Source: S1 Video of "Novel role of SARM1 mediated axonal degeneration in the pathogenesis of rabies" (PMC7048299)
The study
The authors infect cultured mouse primary neurons, from the embryonic cortex and from dorsal root ganglia, with field isolates of lyssavirus including rabies, and examine how the neurons and their processes (axons and dendrites) respond and how virus passes between neurons.

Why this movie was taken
It is part of the basic description of infected cortical neurons, a live complement to fixed, stained samples. Cortical neurons from embryonic day 15 mice (presumably wild type; the caption does not say) were grown in a glass-bottom dish and infected with SHBRV, a lyssavirus from a silver-haired bat, at a multiplicity of infection of 1. Imaging is label-free DIC on a Leica SP5 microscope, so there is no fluorescent marker for virus or cell parts. Single panel, with no uninfected control in view. One frame every 10 min; the caption says 2 to 24 h after infection, while the printed clock runs from 0 to about 24.5 h. Scale bar 50 µm.

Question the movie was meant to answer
Does the appearance of the neurons' processes change during about the first day of infection, and if so how, when and where?

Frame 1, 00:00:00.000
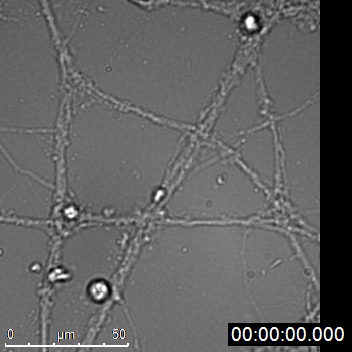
These cortical neurons have wired themselves into a network: their axons and dendrites adhere side by side into thick bundles (fascicles) that run nearly straight between junctions, probably under tension, while a few thin processes cross the bare glass alone. Microtubules and neurofilaments normally hold such processes open as tracks, along which motors carry mitochondria and vesicles to and from the cell bodies. Most cell bodies seem to lie out of view, though the dense, granular mass at the upper edge may be part of a cluster. The bright, round bodies on the bundles are probably dead or dying cells and debris, common in primary cultures.

Lyssaviruses enter neurons by endocytosis, use this transport and replicate in the cytoplasm. At clock zero, about 2 h after SHBRV was added, infected cells should have made little new viral protein. Virions are too small for DIC to resolve, so the readout is process shape: calibre, smoothness, swelling and continuity.

For now the processes are continuous and mostly slender. The bundles' fine granularity, strongest at junctions, probably reflects packed neurites, organelles and small varicosities, and the few small rings near thin processes could be vesicles or debris. This is the baseline; without an uninfected control, later changes cannot be pinned on virus by this movie alone.

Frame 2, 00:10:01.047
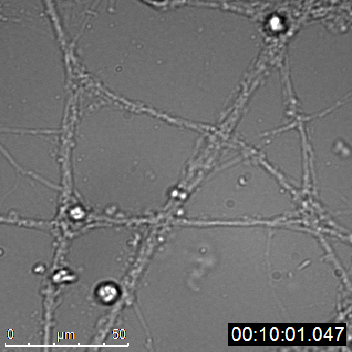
The neurons keep their network essentially unchanged over these ten minutes. The same fascicles, junctions and lone thin processes persist, still continuous, with no new swellings or breaks. The apparent sideways spread of the network is the image being displayed wider, so it is not evidence of axon growth or a change in tension.

The granules within the central fascicle are arranged slightly differently. That could reflect organelles moving in the neurites or neurites shifting against each other, but a small focus change would look the same, and ten-minute sampling is too coarse to follow transport. The small bright body on this fascicle now appears as two adjacent round bodies; it may have fragmented, turned or been joined by another particle. Blurred clumps newly seen over the cell-free spaces are probably debris drifting in the medium.

Stability is expected this early: incoming virus would probably still be entering, travelling or beginning transcription, none of which DIC can show.

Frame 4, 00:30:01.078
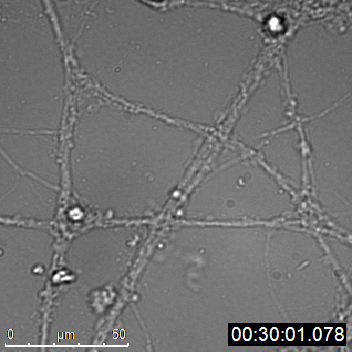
A rounded cell or cell remnant beside the lower central fascicle has probably lysed. It was still compact and highly refractile at 20 min, but by 30 min it is a broader, dull, granular patch. Such a loss of contrast fits a ruptured membrane leaking cytoplasm and leaving a collapsed remnant; flattening onto the glass is less likely, as the patch shows no smooth spreading edge. The body was already round at clock zero, so this is probably background culture death rather than an effect of about 2.5 h of infection.

The neighbouring fascicle stays continuous. On the right-hand fascicle, a two-lobed body is in place by 20 min and more distinct by 30 min. A similar two-lobed particle was floating in the gap beside it at 10 min and is gone by 20, so a fragment of a dead cell has probably stuck to the neurites; a swelling or growth cone arising there in the same ten minutes is less likely. Either way, one such body is not network-wide swelling.

One of the paired bodies has largely faded from view, so the pairing was transient and says little about the neurites.

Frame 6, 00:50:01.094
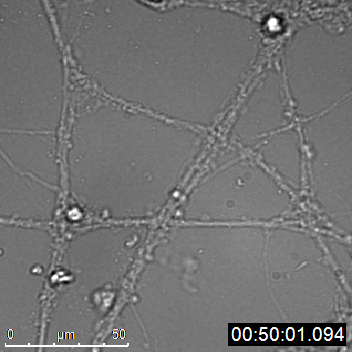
The neurons are still remodelling locally within a stable network: its main fascicles stay continuous, with no general beading or swelling. The two-lobed body on the right-hand fascicle swings out to the side at 40 min and lies back along the bundle by 50 min, with its lobes turned to a new angle. A loosely tethered fragment rocking in the medium would do this; a short exploratory branch that extends and withdraws is possible, but no leading edge or stalk is seen.

In the crook of the upper-left junction, neurites look more loosely spread, with a faint web between them. They may be unzipping as adhesion and tension rebalance, or a thin growth-cone veil may be spreading there.

The dying cell beside the lower central fascicle has drawn into smoother, rounded lobes with a sharper border, so my reading of lysis was too firm: membrane-bound blebs of a dying cell now fit at least as well. None of this local activity needs a viral cause.

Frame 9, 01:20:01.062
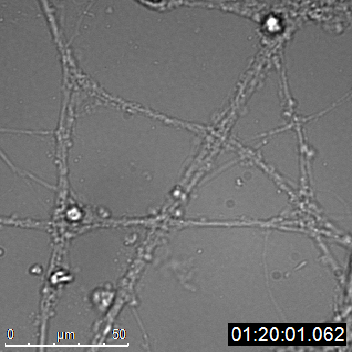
The neurons hold their network steady: about 3.3 h after infection, the main fascicles and thin crossing processes remain continuous, with no spreading beading or obvious loss of calibre. On the right-hand fascicle, the two-lobed body turns and leans outward again at 60–70 min and lies closer to the bundle by 80 min, always at the same spot. Its lobes keep their size while their angle changes, which fits an attached cell fragment rocking on a tether better than a growth cone, which would be expected to change shape or advance.

At the upper-left junction, the faint web does not widen, arguing against progressive unzipping of the neurites; its lower edge now reads as a thin strand bridging the left-hand fascicle and the crossing process. The dying cell beside the central fascicle keeps its lobed form, suggesting that its collapse has slowed and remains confined to that cell. Viral entry or early transcription could be under way, but the neurites show no visible consequence yet.

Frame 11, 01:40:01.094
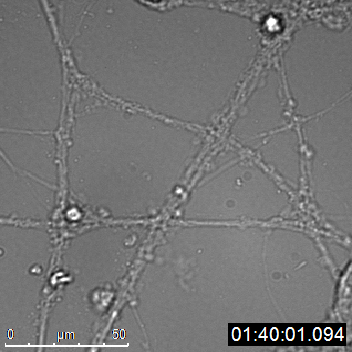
A large, granular body, probably a neuronal cell body or cell cluster, is moving into the network from the lower right. Its rounded front advances a few micrometres over these twenty minutes, while the junctions and isolated debris nearby hold their places, so this is real movement rather than stage drift. It now covers part of the descending fascicle there. Tension in attached neurites could be drawing it inward, as happens when cultured neurons aggregate; active migration, including by a glial cell, is also possible, and its identity cannot be settled from the visible edge.

On the horizontal fascicle a small bulge becomes clearer by 90 min and persists, perhaps a varicosity or organelle cluster. The two-lobed body on the right-hand fascicle stays put, as attached debris should. Elsewhere the processes remain continuous and unbeaded, so about 3.7 h after infection the neurons show mechanical rearrangement but no widespread neurite change.

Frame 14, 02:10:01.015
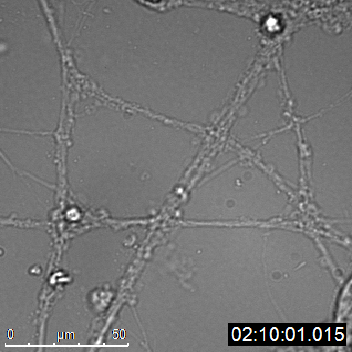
The large body at the lower right has reversed: its front holds for about ten minutes, then draws back some 3–4 µm toward the edge of the field. That corrects my earlier picture of movement into the network, and it weakens passive pulling by tense neurites. A live cell or cluster whose cortex and edge contract, or which is probing back and forth, fits better. The descending fascicle does not follow it. A round, dark, ring-like spot overlies that fascicle, but it looks like two spots lying over bare glass, so it is probably debris or an optical mark rather than a vacuole or swelling.

The two-lobed body on the right-hand fascicle settles closer to the bundle by 130 min. The small bulge on the horizontal fascicle fades, which favours a passing organelle cluster or reversible varicosity over lasting damage. The lone branch running outward from the right-hand fascicle is thinner in its outer half, the first hint of change in a fine process. The main processes stay continuous about 4.2 h after infection, without progressive beading.

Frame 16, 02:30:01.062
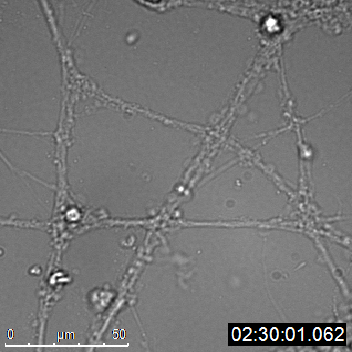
The large body at the lower right pulls away faster than before, moving only a few micrometres by 140 min and then almost out of view by 150 min. A live cell or cluster retracting or migrating off fits this acceleration. It uncovers the descending fascicle, which is continuous, so contact caused no visible break. Fine material left near the fascicle may be retraction fibres or uncovered neurites.

Between 140 and 150 min, the central fascicle becomes narrower and more loosely strung around its lower junction, and a short side process stands out below it. Neurites may be unzipping, or a thin cell may have moved off the bundle; a small focus shift could exaggerate either. The two-lobed body on the right-hand fascicle looks larger, rounder and more refractile, probably because another drifting particle has landed on it.

The outer half of the lone branch from the right-hand fascicle is now very thin and dotted, while its inner half is smooth and thicker. Cytoplasm may be pooling into small beads as its far end fails, or the process may be lifting from the glass. These changes remain local about 4.5 h after infection, without network-wide beading.

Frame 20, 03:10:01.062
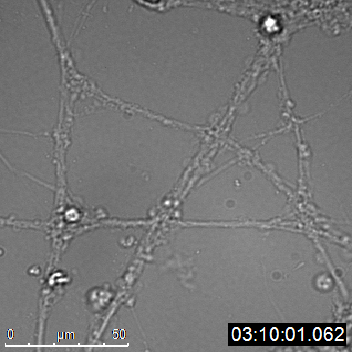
The central fascicle is carrying material along itself in both directions, toward its lower junction. From below, a bulge travels about 10 µm up the bundle, covering about 7 µm between 160 and 170 min, then slowing almost to a stop by 190 min. That averages well under 1 µm/min, far slower than fast vesicle transport, so a growth cone crawling on neighbouring neurites, a slow cytoplasmic swelling or a thin migrating cell fits better. From above, the paired refractile bodies sit still until 170 min, then jump about 7 µm by 180 min and stop. They are probably debris dragged by shifting neurites or a moving cell.

The short side process below the junction is no longer separate by 160 min, which suggests reversible rearrangement. The refractile particle on the right-hand two-lobed body is gone by then too, as expected of loosely attached debris. The outer half of the branch leaving the right-hand fascicle stays thin and dotted, so that change is not a flicker. About 5.2 h after infection, the fascicles remain continuous, without network-wide beading.

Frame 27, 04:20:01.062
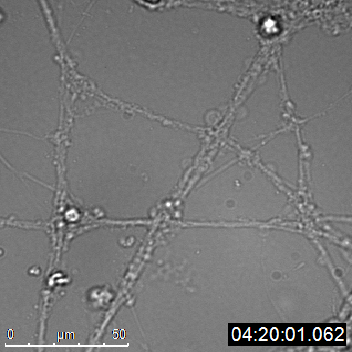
The neurons keep their main fascicles continuous to about 6.3 h after infection, but membrane along the central fascicle may be starting to bleb. Beside its upper junction, a faint, lumpy patch has rounded into a pale, thin-walled sphere about 6 µm across, clearest in the last 20 minutes; a similar pale sphere across the bundle was already there. Low contrast inside suggests watery content, as when membrane detaches from its cortex or a compartment swells. A dying neurite, osmotic stress or attached debris could all produce this, so it is not a viral signature.

Below the lower junction, the bulge that had climbed the bundle has stalled and remains prominent, and the paired bodies stay parked.

At the right-hand junction, an outgoing process lengthens by about 5 µm in 20 minutes to 3:30, looks shorter and hooked at 4:00, then runs out of view again by 4:10. That fits a process, or part of a motile cell, extending and probing better than simple tightening. The large body at the lower right edges back in. The lone branch from the right-hand fascicle carries fine beads along its outer half, the clearest process change so far.

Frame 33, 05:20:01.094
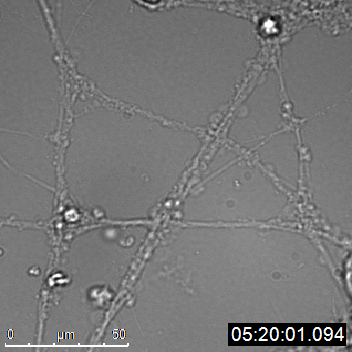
A connection leaving the right-hand junction is lost abruptly: the outgoing process that had been extending is still there at 270 min and gone by 280, leaving no beaded fragments in view. Rapid withdrawal, release under tension, or zippering onto the neighbouring branch fits better than slow fragmentation. A smooth, strongly refractile rounded body, probably a cell, arrives beside the descending fascicle by 270 min, just before the loss. The process may have belonged to it or been pulled by it, though no attachment is visible, and whether it is the earlier granular body rounding up is unclear. The fascicle beside it stays continuous.

On the lower central fascicle, the stalled bulge sinks into the bundle by 280 min, leaving a narrower file of rounded granules: redistributed cytoplasm, a thin cell flattening, or early local beading. The pale sphere beside the upper central junction shrinks into a lumpy patch, while the one opposite persists, as bleb retraction or bursting would explain. A ring-like bulge about 4–5 µm wide becomes clearer at the upper end of the right-hand fascicle.

The outer branch from that fascicle is dotted along much of its length. About 7.3 h after infection, other changes remain local.

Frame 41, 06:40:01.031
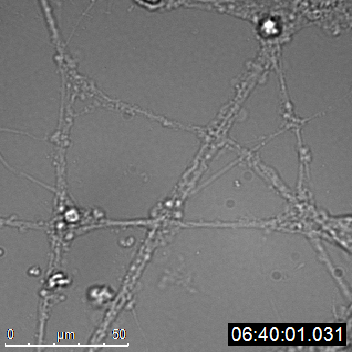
A live, motile cell has probably climbed onto the network at the right-hand junction. The refractile rounded body sits almost still beside the descending fascicle until 370 min. By 390 min it has shifted up to the outgoing fascicle, and by 400 min it lies there as a granular wedge tapering into the junction, having moved roughly 15 µm. This pause, jump and elongation suits a migrating neuron or glial cell using neurites as a track, and argues against inert debris, though tense neurites could also have reeled it in. The descending fascicle stays continuous.

Fine spikes fan out from the junction at 390 min and are gone by 400, when the diagonal fascicle above has thickened. Filopodia of a leading process or growth cone entering that fascicle could explain both, as could neurites splaying under the new load.

The ring-like bulge on the upper right-hand fascicle has subsided, so that swelling was reversible. About 8.7 h after infection, widespread beading is still absent.

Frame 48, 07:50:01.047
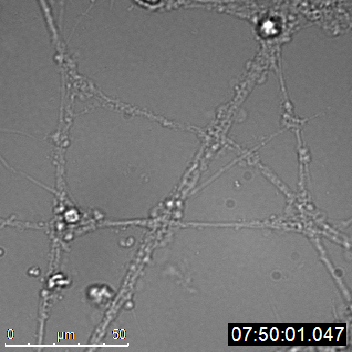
The motile cell at the right-hand junction does not stay on the network. It spreads further over the junction at 410 min, holds a broad, granular body with a sharp upper edge until 420, then withdraws outward by 440 and is essentially out of view by 450. This reversal supports a live cell probing or crawling over neurites, probably by actin protrusion and contraction, and argues against my suggestion that taut neurites had reeled it in.

Its departure uncovers a continuous granular outgoing fascicle. A finer strand beside it is clear by 460 min, perhaps a neurite or a retraction fibre. The diagonal fascicle also slims, as expected if the cell's leading process had thickened it.

Beside the lower central fascicle, a small knot becomes a bright, round body by about 440 min and persists: a local swelling at a branch base, or stuck debris. About 9.8 h after infection, the main fascicles remain continuous, without widespread beading.

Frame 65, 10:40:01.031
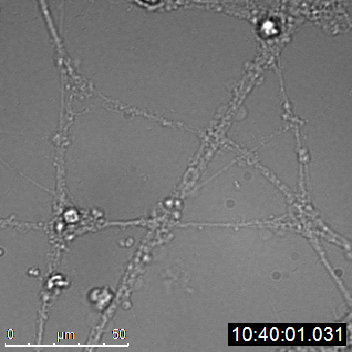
Fine processes are now being lost, and the thinner bundles are becoming uneven, while the thickest hold. The lone branch from the right-hand fascicle was a beaded but attached line at 470 min; by about 600 min only a short stump remains at its base, with a faint, interrupted trace beyond. Beads that part in this way fit local cytoskeletal breakdown and fragmentation. The thin strand bridging the left-hand fascicle and the upper-left crossing process parts at about 530–550 min, leaving a short side branch ending in a loop.

The horizontal fascicle's right half narrows from about 4 to 3 µm in visible width and carries small beads, and the crossing process tapers to a thread near the upper-left junction. The upper central fascicle keeps its width, so defocus of the whole field is not the full explanation. The lower central fascicle carries rounded side bulges about 3 µm across.

Thin processes on the glass also fade, but debris on the glass has lost contrast with them, so slow focus drift can explain much of that. A pale, thin-walled sphere begins to bulge beneath the horizontal fascicle at the right-hand junction. At about 12.7 h after infection, viral replication could contribute, but culture or light stress remains possible.

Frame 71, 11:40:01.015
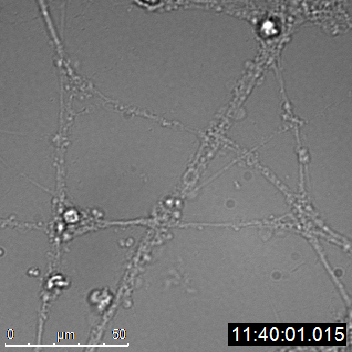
The neurons hold nearly steady for this hour: to about 13.7 h after infection, the main fascicles stay continuous and the lumpiness I described does not clearly progress. The lower central fascicle keeps its rounded side bulges in much the same places, and one bright granule there dulls. In degenerating axons, beading often spreads and leads to breaks, so this plateau fits stable varicosities or loosely packed neurites better than a runaway cytoskeletal collapse.

The outer branch of the right-hand fascicle remains a short stump, with a faint, interrupted trace of the old process beyond it, so its separation holds rather than reversing. The thin process reaching the left-hand fascicle fades further away from its attachment; with glass-bound debris equally faint, focus or lifting off the glass is as likely as narrowing.

The pale sphere beneath the horizontal fascicle at the right-hand junction becomes clearer, about 6 µm across, so blebbing reaches that junction without severing it. The oval compartment in the central fascicle persists without obvious enlargement, arguing against a rapidly swelling vacuole.

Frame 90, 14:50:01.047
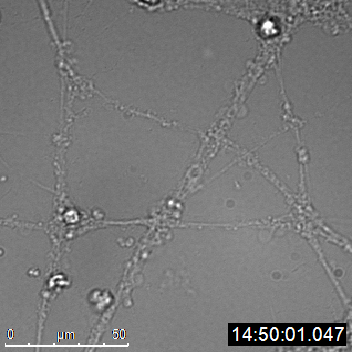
The neurons are remodelling local segments of neurite rather than degenerating network-wide: to about 16.8 h after infection, every thick fascicle stays continuous. The lower central fascicle changes most. A pale, thin-walled sphere on its flank, faintly visible before, grows sharper and larger, to roughly 4 µm across by 14:50, while the bundle just below the junction becomes more loosely strung, with separate bright granules by 13:50. Membrane detaching from a weakened cortex, or cytoplasm pooling where transport stalls, would give such blebs and varicosities. Pale spheres beside the upper central fascicle and the right-hand junction also persist without bursting, so blebbing need not lead to breakage.

Thinner connections fare worse. The upper-left crossing process is drawn to barely visible threads at both ends, with its material bunched into beads between. On the outer branch of the right-hand fascicle, an isolated lump now lies about 6 µm beyond the stump, as expected of a detached remnant. At the left junction, a refractile granule dims by 12:40 and is gone by 13:20, probably debris released or broken down. Viral replication could contribute, but slow culture stress fits equally well.

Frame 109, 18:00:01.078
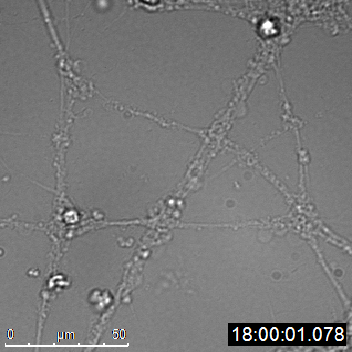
A second thin neurite has probably begun to break down. The strand on the inner side of the right-hand fascicle, crossing the diagonal fascicle, was fairly smooth and traceable almost to the central fascicle. By about 17:00 its upper part is a row of small beads, and just short of the diagonal fascicle it becomes a faint remnant, which it still is at 18:00. Such beading in other neurons follows microtubule loss and stalled transport. With little cytoplasm and no neighbours to support them, lone processes would be vulnerable, though partial lift-off could hide the faint part.

Loss is not general: between 16:20 and 17:00 the process from the upper-left junction becomes more distinct where it meets the central fascicle, probably through material spreading along it or neurites tightening.

Membrane blebbing reaches the upper-left junction, where a pale sphere about 4–5 µm across appears. On the lower central fascicle, the side bulges shift and partly merge into a broader, lumpy bundle, yet it holds. About 20 h after infection, this fits viral injury or culture stress.

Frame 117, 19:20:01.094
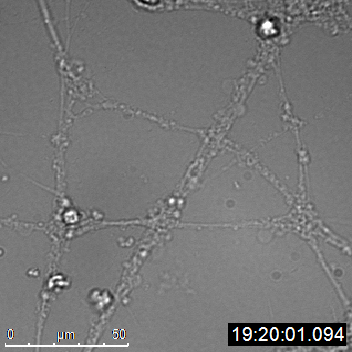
The neurons have re-formed a connection beside the upper-left junction, where a similar bridging strand had parted around 9 h on the clock, so neurites there can still rearrange about 21.3 h after infection. A short side branch from the left-hand fascicle ended in a small loop at 18:00; between about 18:50 and 19:20 material from the process crossing to the central fascicle comes to meet it, and that process now appears forked. Adhesion and tension probably shifted the neurites until they touched and zippered. Active growth is possible, but no growth cone is seen.

The beaded strand from the right-hand fascicle stays beaded without clearly losing more length, so its degeneration is slow or partial. The pale sphere at the upper-left junction becomes granular and strongly refractile and grows to about 6 µm, more like a compartment filling with dense material, or a particle lodging there, than a bleb retracting. On the lower central fascicle, a flank bulge near the dying cell changes shape, then rounds up again, and the bundle holds: reversible membrane activity rather than steady breakdown. A granule appears at the left junction only by 19:20, perhaps debris or a fresh swelling.

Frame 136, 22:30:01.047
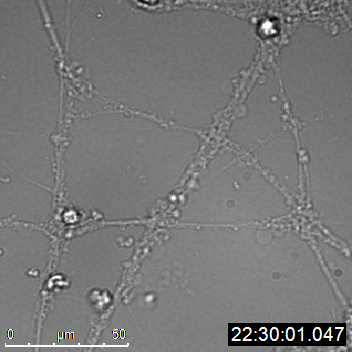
The neurons are still trading local loss against repair rather than collapsing: about 24.5 h after infection, every main fascicle remains continuous. The connection beside the upper-left junction holds; its looped, lumpy lower arm becomes a thin, straighter strand by about 21:30, as expected if the new contact bears tension and slack is drawn up.

The beaded strand from the right-hand fascicle has a hooked end and has lost perhaps 3 µm of traceable length, which fits slow fragmentation or recoil. The thin process at the left junction can again be followed well beyond its attachment, so I was wrong to count its fading as likely loss; focus or lift-off explains it better.

In the central fascicle, the oval compartment is replaced by packed granules, so it was probably a gap closed by shifting neurites or a vacuole that collapsed. Blebs along the bundle change shape without severing it. Rounded bodies newly beside the neurites could be shed blebs or drifting debris; none is seen detaching.

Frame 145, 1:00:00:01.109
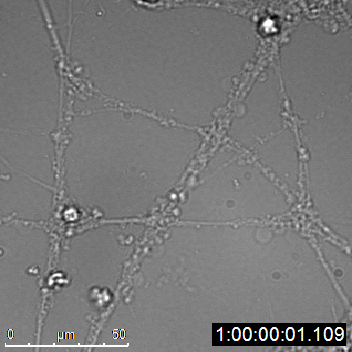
The neurons hold their network to about 26 h after infection: every main fascicle and junction stays continuous, and the lumpy lower central fascicle keeps its granules and flank blebs in nearly the same places. The blebs persist without breaks, so the underlying cytoskeleton probably still bears tension. By now infected neurons could well be making viral protein, but this does not show as abrupt loss of processes.

Fine neurites remain the weak point. The thin strand leaving the central fascicle toward the beaded stump is fainter and more granular, consistent with its remnant slowly fragmenting, though slight focus loss could add to this. The stump itself keeps its length, with a small fork at its hooked end.

The rounded bodies beside the lower central and right-hand fascicles are gone within ten minutes, so they were probably drifting debris, which weakens my suggestion of freshly shed blebs. Slow, local beading and blebbing fit viral injury or culture stress equally well.

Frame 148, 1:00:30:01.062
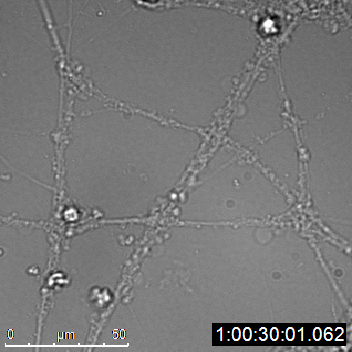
The neurons end the recording with their network intact: at clock 24.5 h, about 26.5 h after infection if clock zero was 2 h, every thick fascicle and junction is continuous, and its blebs and granules barely move. The one clear local change comes in the last half hour: a straight strand roughly 10 µm long, visible by 24:10 and thicker by 24:30, links the top of the central fascicle to the granular mass above, and a smooth strand in line with it stands out along the bundle. Neurites pulled taut or shifted sideways would explain this; because it thickens over some twenty minutes, an extending process is also possible, though no growth cone is seen.

Very fine processes on the bare glass near the upper-left junction and below the right-hand junction also become easier to trace as debris on the glass regains contrast, so focus is returning and some of the fading I read as loss was not real. The outer branch of the right-hand fascicle does not come back: its stump and scattered granules remain, so that loss stands.

Across the day, neurites became lumpier and blebbed locally, and two lone processes beaded and broke, without network collapse. Infection could contribute, but without uninfected neurons, culture or light stress remains equally possible.

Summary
The cortical neurons form a network of bundled axons and dendrites, held by adhesion and tension and maintained by cytoskeleton and transport. Clock times run about 2 h behind time after infection. Many early events were local or reversible: bulges shifted, debris landed on neurites, and a probably motile cell or cluster advanced and withdrew, covering the right-hand junction from 6:40 until about 7:20 without severing its fascicles.

Slower change runs beneath these events. The branch running outward from the right-hand fascicle thins in its outer half by 2:10–2:30, is dotted by 4:20–5:20, is reduced to a stump by about 10:00, and ends as a stump with scattered granules. The strand on that fascicle's inner side beads by 17:00 and ends as a hooked stump. The thinner fascicles look narrower and more uneven until about 15 h: visible width falls from about 5.4 to 2.4 µm on the horizontal fascicle's right half and from 5.6 to 2.2 µm on the upper-left crossing process, then recovers slightly. The upper central fascicle stays near 6.4 µm. A strand bridging the upper-left junction parts near 9:00 and re-forms around 19:20. The thick fascicles held throughout.

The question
Partly. Processes do change: thinner bundles grow uneven, blebs and varicosities collect along the central fascicle, and some lone processes bead and break. It begins gradually, within the first few hours of recording, first in one lone branch; it is plain by 10–15 h and does not become network collapse by 24.5 h. Because it starts about 4 h after infection, when new viral protein should be scarce, the onset alone does not point to virus.

This resembles slow, uneven axon or dendrite degeneration. Focus drifts for most of the day and partly returns at the end, as debris on the glass shows, so visible widths exaggerate the loss and the fading of processes on bare glass is unreliable. The broken outer branch and inner strand do not return with focus. The companion movie of infected dorsal root ganglion neurons shows much wider granular break-up, but also lacks an uninfected control. Without controls, viral markers or neurite labels, this movie cannot show that virus is the cause, or which process type is affected.

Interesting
1. Lone processes fragment while bundles hold. Neighbours may give mechanical or metabolic support, or bundles may conceal broken members. I am moderately confident in the pattern and unsure of the cause. Sparse labelling of single axons and dendrites, with mock and inactivated-virus controls, would test it. Since loss of SARM1 slows axon degeneration in Zika-infected spinal cord cultures (PMC9043327), Sarm1-null neurons could test that pathway here.

2. Pale membrane spheres come and go, yet one beside the upper central fascicle persists from about 3:00 to the end, and another, about 6 µm across, beneath the right-hand junction from about 10:40. They may be blebs from a weakened cortex or ion imbalance. Their persistence is fairly certain, their nature is not. Membrane, calcium and microtubule reporters would distinguish blebs, swollen varicosities and attached debris.

3. A probably motile cell crosses neurites without breaking the fascicles, though one outgoing process vanished within ten minutes of a rounded body arriving. It could be a migrating neuron or a glial cell; nothing here shows that it responds to degenerating processes. Live neuronal, microglial and astrocyte reporters, plus glial depletion, would show what it is and whether it alters loss.

